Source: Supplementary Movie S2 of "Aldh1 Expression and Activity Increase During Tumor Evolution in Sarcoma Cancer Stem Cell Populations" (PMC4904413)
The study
The authors use human bone marrow mesenchymal stem cells transformed with defined oncogenic events as sarcoma cell-of-origin models, and cell lines derived from the xenograft tumours these form in mice. They compare adherent cultures with cultures grown as floating spheres.

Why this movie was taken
It is part of the monitoring of sphere culture by time-lapse microscopy. The cells are T-5H-FC#1, a xenograft-derived line carrying hTERT, E6/E7, SV40 small T, H-RAS-V12 and FUS-CHOP. For sphere culture, cells are plated at low density on a non-adhesive coating in serum-free medium with EGF, bFGF and methylcellulose, which is added to limit cell movement and aggregation. The view is greyscale, with no marker colour described. It appears to be a mosaic of adjacent pictures merged by the imaging system, so straight tile borders and brightness steps are not biological. Images were taken every 8 h during 6 days; the file has 21 frames, so the exact time per frame is unsure. No clock or scale bar is shown.

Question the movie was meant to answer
How do individual cells behave over days in these conditions, and does any multicellular group arise by division, by joining of cells, or both?

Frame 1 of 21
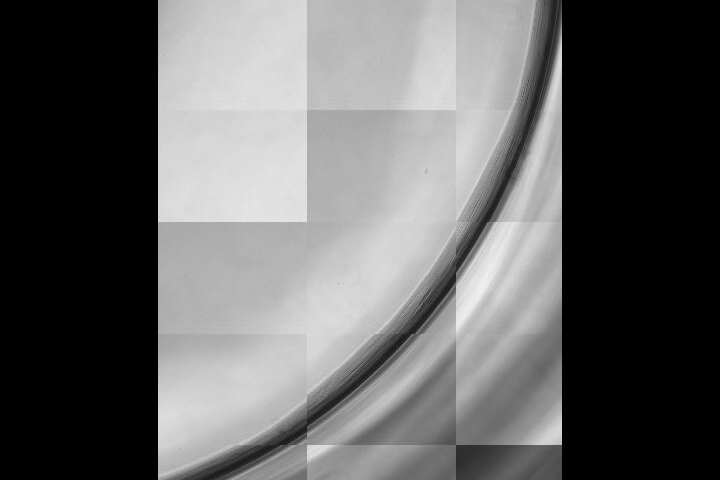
Transformed human mesenchymal stem cells are starting here as a very sparse suspension, with little sign yet of any multicellular group. The T-5H-FC#1 line carries hTERT to maintain telomeres, E6/E7 to disable p53 and RB, small T to inhibit PP2A, H-RAS-V12 to drive growth signalling, and the FUS-CHOP fusion of myxoid liposarcoma. Normal mesenchymal cells rely on integrin attachment, and isolated ones tend to stall or die when unanchored, although they can live as spheroids once they aggregate (PMC4663368). Oncogenic RAS and small T are known to relieve anchorage dependence, while EGF and bFGF replace serum mitogens. The test is whether single cells can grow into spheres unanchored, or whether spheres form because cells meet and stick, which methylcellulose should limit but may not abolish.

Inside the curved well wall, the medium is almost empty: only one small body in the open well is large enough to be a cell. A faint pair of dots closer to the well centre and another dot near the wall are much smaller and probably debris. Faint ring patterns may be cells still suspended above focus, so the true starting number is uncertain. Nothing spread or sphere-like is visible, giving a baseline against which division and joining can be judged.

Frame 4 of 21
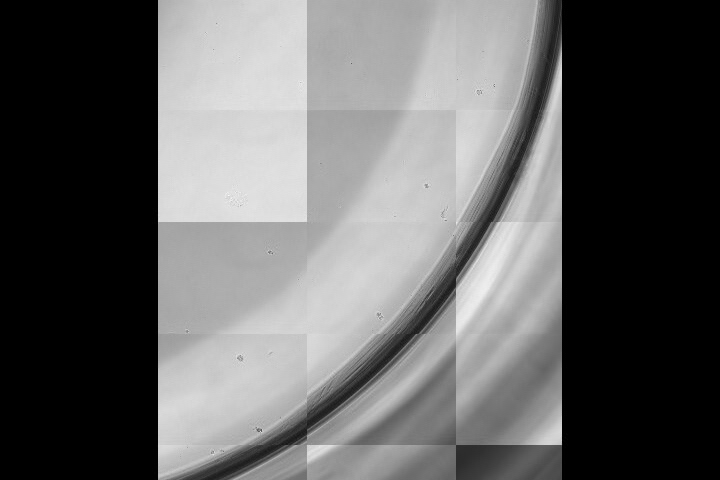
The cells have probably finished settling onto the non-adhesive floor, and a few are now surviving there as rounded cells or tiny groups, none spreading as an attached mesenchymal cell would. Most appear in a single step right after the first frame and the number then changes little, which fits sinking into focus or refocusing rather than proliferation. The opening frame therefore underestimated the starting population. The body now near the wall, midway along the arc, is already two-lobed when it first comes into view, so it may have begun as two daughters or two cells stuck together; its history before that is not recorded.

Near the upper wall, one compact body becomes broader and lobed with no neighbour seen to merge into it. This suggests division with daughters staying attached, perhaps through cadherins, although swelling, blebbing or an unseen joining between frames remains possible. RAS signalling with EGF and bFGF could supply that anchorage-free drive.

Methylcellulose has not stopped all movement: the two-lobed body and a rounded one shift toward the wall, probably carried passively, while others stay put. No collision between groups is visible. The finest static specks and the granular patch are probably debris or dead-cell remains.

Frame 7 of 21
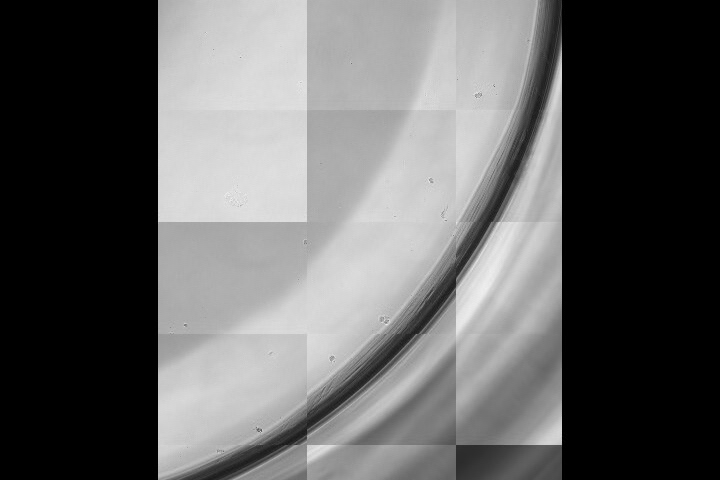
The cells are still living mainly as separate, unattached units, with one group clearly building up over roughly a day and a second beginning to. Near the wall midway along the arc, the small lobed body becomes a broader cluster with two clear lobes, perhaps a third cell by now. No separate cell is seen approaching it, so division with daughters held together is the likelier reading. It also shifts away from the wall and back, however, so an encounter between images, or even a swap of identity, cannot be excluded. A smaller body toward the well centre lengthens into two lobes, a possible first division. Most other bodies gain little size, which suggests slow or uneven cycling despite RAS and EGF/bFGF signalling.

Movement is considerable: one rounded body travels steadily toward the wall, passing a fixed speck without picking it up, and the lengthening body drifts in the same general direction after a slow start. With no spread lamellae visible, passive drift is probable, though blebbing-driven motility is possible. Methylcellulose therefore leaves room for encounters, as in breast tumour sphere cultures, where cells in it still drift and gather at the well edge (PMC7865010), but no joining is resolved yet.

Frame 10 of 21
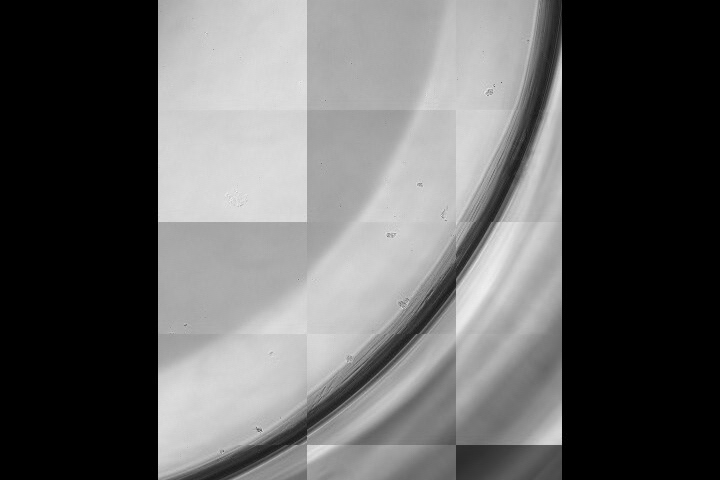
The cells remain separate, unattached units; growth continues in several of them over roughly a day, and no two groups fuse. The group near the wall midway along the arc keeps its cells together as it moves away from the wall and back, its two lobes enlarging unequally before it becomes a more irregular, several-lobed clump. Staying intact on the move implies real cell-cell adhesion, probably cadherin-based, and the added bulk and lobes fit another division better than cells repacking alone. A second unit, arriving from the well centre, is now a clear doublet. It looked two-lobed before it reached the tile seam that cuts it at the start of this interval, so division with daughters retained is the likely reading. The upper group also broadens a little without a partner.

The newcomer moves furthest, while the nearest small body drifts the opposite way and the specks stay fixed. Local convection in the medium or rolling could explain this, as could weak blebbing motility. The body that was heading for the wall has halted beside it. The upper group comes nearer to a fixed speck without clearly joining it.

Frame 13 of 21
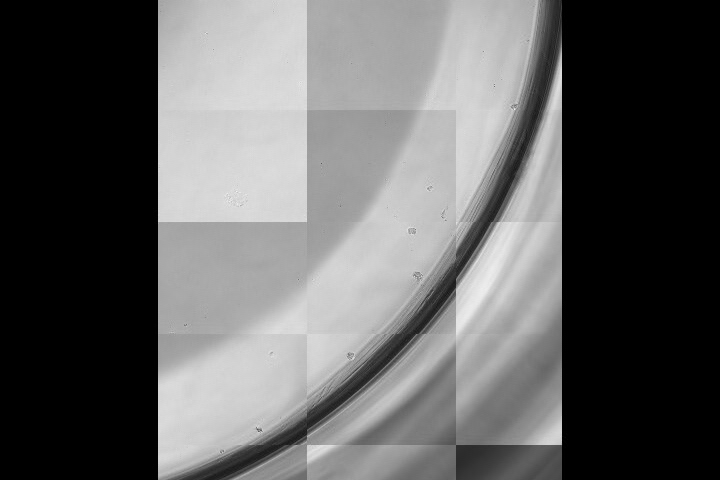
The surviving groups keep growing as separate units, and one of them, the midway group, rounds up for now; there is still no fusion. The newcomer from the well centre moves as a two-lobed pair, turns, and then stays near one place while it fills out into a broader, blockier body, perhaps of four cells. No partner arrives, so retained daughters from another division are the likelier source, although cells tightening together or a change of viewing angle could also contribute. The midway group first stretches out, then rounds up from its irregular shape while travelling along the wall; cadherin adhesion and actomyosin tension could drive this, but so could turning.

Farther down the wall, the rounded body halted there broadens slightly without a partner, while the small paired unit nearer the newcomer gains little, so growth remains uneven between units.

The upper group leaves its neighbouring specks behind and reaches the wall, which argues against the possible joining noted earlier. It looks somewhat smaller and more irregular there, from partial masking by the wall, turning or loss of cells. The midway group and newcomer are now closer, making an encounter possible, but they remain clearly separate.

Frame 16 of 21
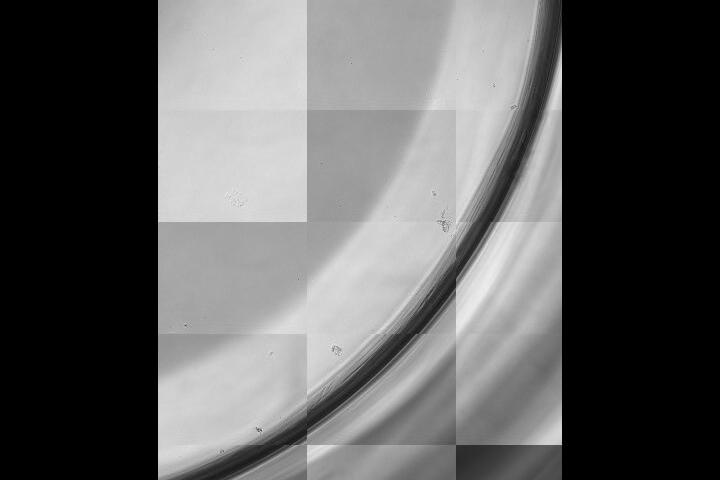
Encounter now seems to add to division: two groups that grew separately come together and probably join. The midway group leaves the wall as a rounded body with one small, cell-sized side lobe, then broadens into a looser, many-celled cluster with no large partner seen arriving, so retained daughters remain the likely source of that growth. The newcomer drifts toward the wall and elongates; the two then lie side by side, still separate, before one irregular body remains against the fixed debris. Cadherin contacts could hold them together, but the tile seam cuts this body and it looks smaller than the two combined, so overlap, loss of cells or one group moving out of view remain possible.

The upper group, in contrast, shrivels. At the wall its outline falls by about a third within one interval, and what is left stays as a small, angular, motionless body. Because it had been growing and moving until then, death with shedding of cells is probable, although masking by the wall or attachment there could contribute.

Farther down the wall, another group stays put, then moves inward and looks broader and oval, consistent with division or turning. The small pair barely grows, so proliferation remains uneven.

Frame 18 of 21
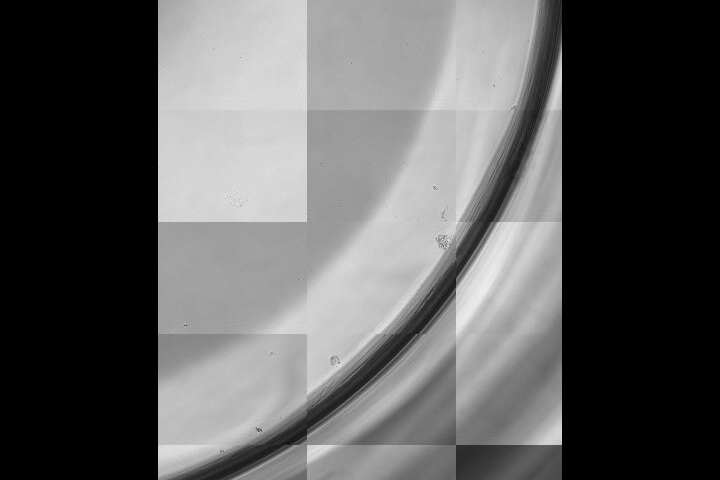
The two groups that met now behave as one cohesive group, strengthening the case that joining as well as division built it. The combined body leaves the fixed debris and moves along the wall as a single unit. Clear of the tile seam, its projected area about equals that of the two groups added together just before contact, so it has probably kept the cells of both, and the small size at the last note was an effect of the seam. The debris stays behind, and no second group reappears, so simple overlap is now less likely. The body goes from angular to broader, with many small cell outlines and a rough, lobed edge, so it has not rounded into a sphere. Cadherin contacts probably hold the cells, as in other tumour spheroids; further division may add bulk, but no mitosis is resolved.

The group farther down the wall rounds from an oval while drifting to the wall and partly back, with little clear gain in size, so compaction or turning explains it better than division. The small pair still barely grows. The shrunken upper group stays fixed at the wall with no recovery, which fits a dead or dying remnant better than a living group turning.

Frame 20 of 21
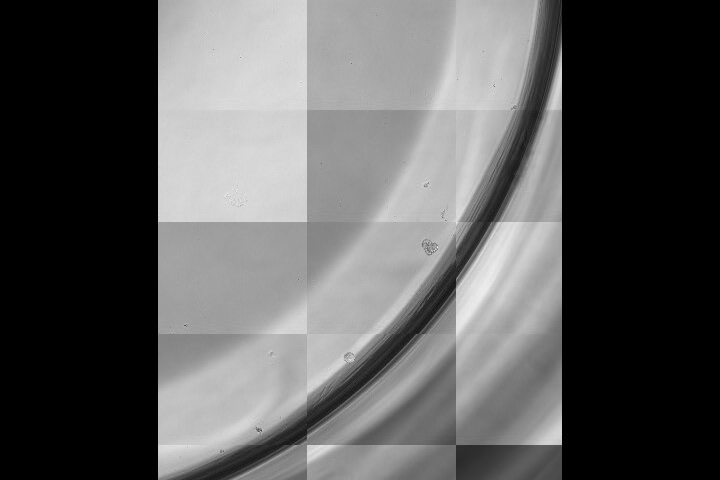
The joined cells stay together but have not remodelled into a sphere, so cohesion has come before rounding. Their shared body first widens sideways against the wall, then travels inward as one piece and becomes a tighter, heart-shaped cluster with clearer cell outlines. The notch may mark the old boundary between the two groups, with cadherin contacts holding them while cortical tension slowly rearranges the cells; uneven division or a new viewing angle could also produce lobes. Its survival as a unit on the move further supports joining. No further partner arrives and no mitosis is resolved.

The group farther down the wall slides along it as an oval, then returns past its starting place as a smooth, round body only slightly larger, so turning or compaction explains most of this change, with at most a little growth. The small pair drifts inward with little growth, and the shrunken upper group stays fixed in place, so fates remain uneven.

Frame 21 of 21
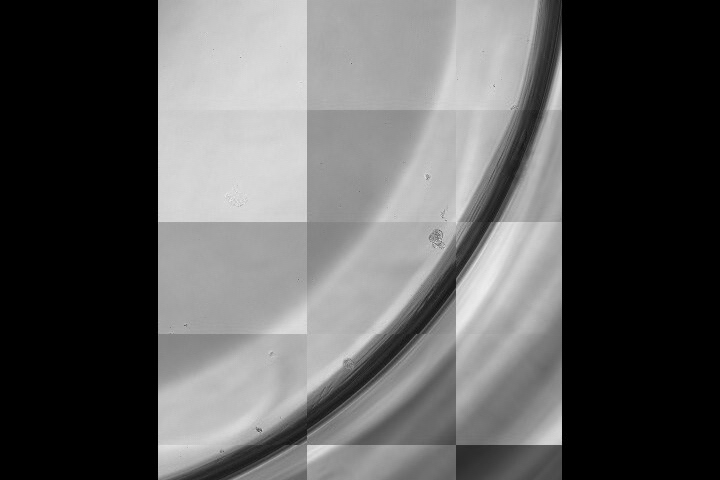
The joined cells end the movie as one cohesive but still irregular group, so adhesion is holding while rounding remains incomplete. Over this single interval, roughly 8 h, the heart-shaped cluster travels back along the wall toward the fixed debris and now shows a broad, rounded main mass with a smaller, looser lobe. The lobe could be one founding group not yet absorbed, cells loosening from the edge, or the same cluster seen after turning; the notch seen earlier is therefore not secure evidence of an old boundary.

The round group farther down the wall slips back against it at similar size, its duller look probably due to the wall's shadow. The small pair drifts and looks more compact, with no growth, and the upper group stays put.

Overall, the movie supports both routes: probable division with daughters retained, then a probable joining despite methylcellulose. No mitosis was resolved, and only a few units grew.

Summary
These transformed mesenchymal cells survived without spreading and built groups unevenly. RAS-V12, small T and E6/E7 are known to relax anchorage and cell-cycle control, while EGF and bFGF replace serum mitogens; this movie tests none of them individually. At a nominal 8 h per frame (times are approximate), almost no cells were visible at the start. Rounded cells or tiny groups, one already a doublet, came into focus one frame later, mostly through settling or refocusing. Over the next days several units enlarged with no partner seen arriving: the midway group and the newcomer from the well centre before they met, the group farther down the wall mainly from about day 3 onward, and the upper group until about day 3. Retained daughters are the likely source. The upper group then shrivelled at the wall around day 4 and stayed as a small fixed remnant. Around day 5 the midway group and newcomer met and probably joined; their shared body then moved as one, so adhesion, perhaps cadherin-based, held it. At the end (nominally 6.7 days, or 6 as stated) it was cohesive but still irregular. The lower group was rounder, while the small pair had barely grown.

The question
The movie answers it partly. It supports both routes. For division, the group farther down the wall is the cleanest case: its projected area roughly triples between frames 7 and 20, with no merger seen. If it is a ball of cells of constant size, that is one doubling in roughly 1.5 to 2 days. However, no mitosis was resolved, and 8 h gaps could hide small cells joining. For joining, two separate groups lie side by side at frame 15, share one seam-cut body at frame 16, and are replaced by a single body at frame 17 whose area about equals the two added together; it stays intact through frame 21. The contact itself was hidden, so joining is probable. The companion movie of the same line (S1) shows a similar event, two groups near the wall at its frame 10 giving way to one larger group at frame 11. Methylcellulose therefore did not prevent encounters, and the largest group is probably not clonal. In breast tumour sphere cultures, only 32% of spheres in low-attachment wells seeded with two colours were single-coloured, and cells still drifted in methylcellulose (PMC7865010).

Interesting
First, neighbouring units in the same medium fared very differently: the small pair stayed small, other groups enlarged, and the upper group grew and then shrivelled. This could reflect dormancy, slow cycling, death or differing self-renewal. I am fairly sure of the pair's poor growth and the upper group's shrinkage, but not of the causes. Viability dyes, a FUCCI cell-cycle reporter and replating single units would test it.

Second, the joined group remained lobed for a nominal day or more, whereas the lower group became rounder. Weak cortical tension or incomplete mixing of the founders is possible; turning is an alternative. Confidence is low. Two-colour mixing, three-dimensional imaging, cadherin blockade and myosin inhibition would help.

Third, growing groups travelled back and forth near the wall while debris stayed fixed, so the well edge may promote encounters, as reported for breast tumour cells that drift to the well edge (PMC7865010). The movement is clear; whether it is convection, rolling or blebbing motility is unknown. Inert beads alongside live cells, and faster imaging with or without myosin inhibition, would separate these.

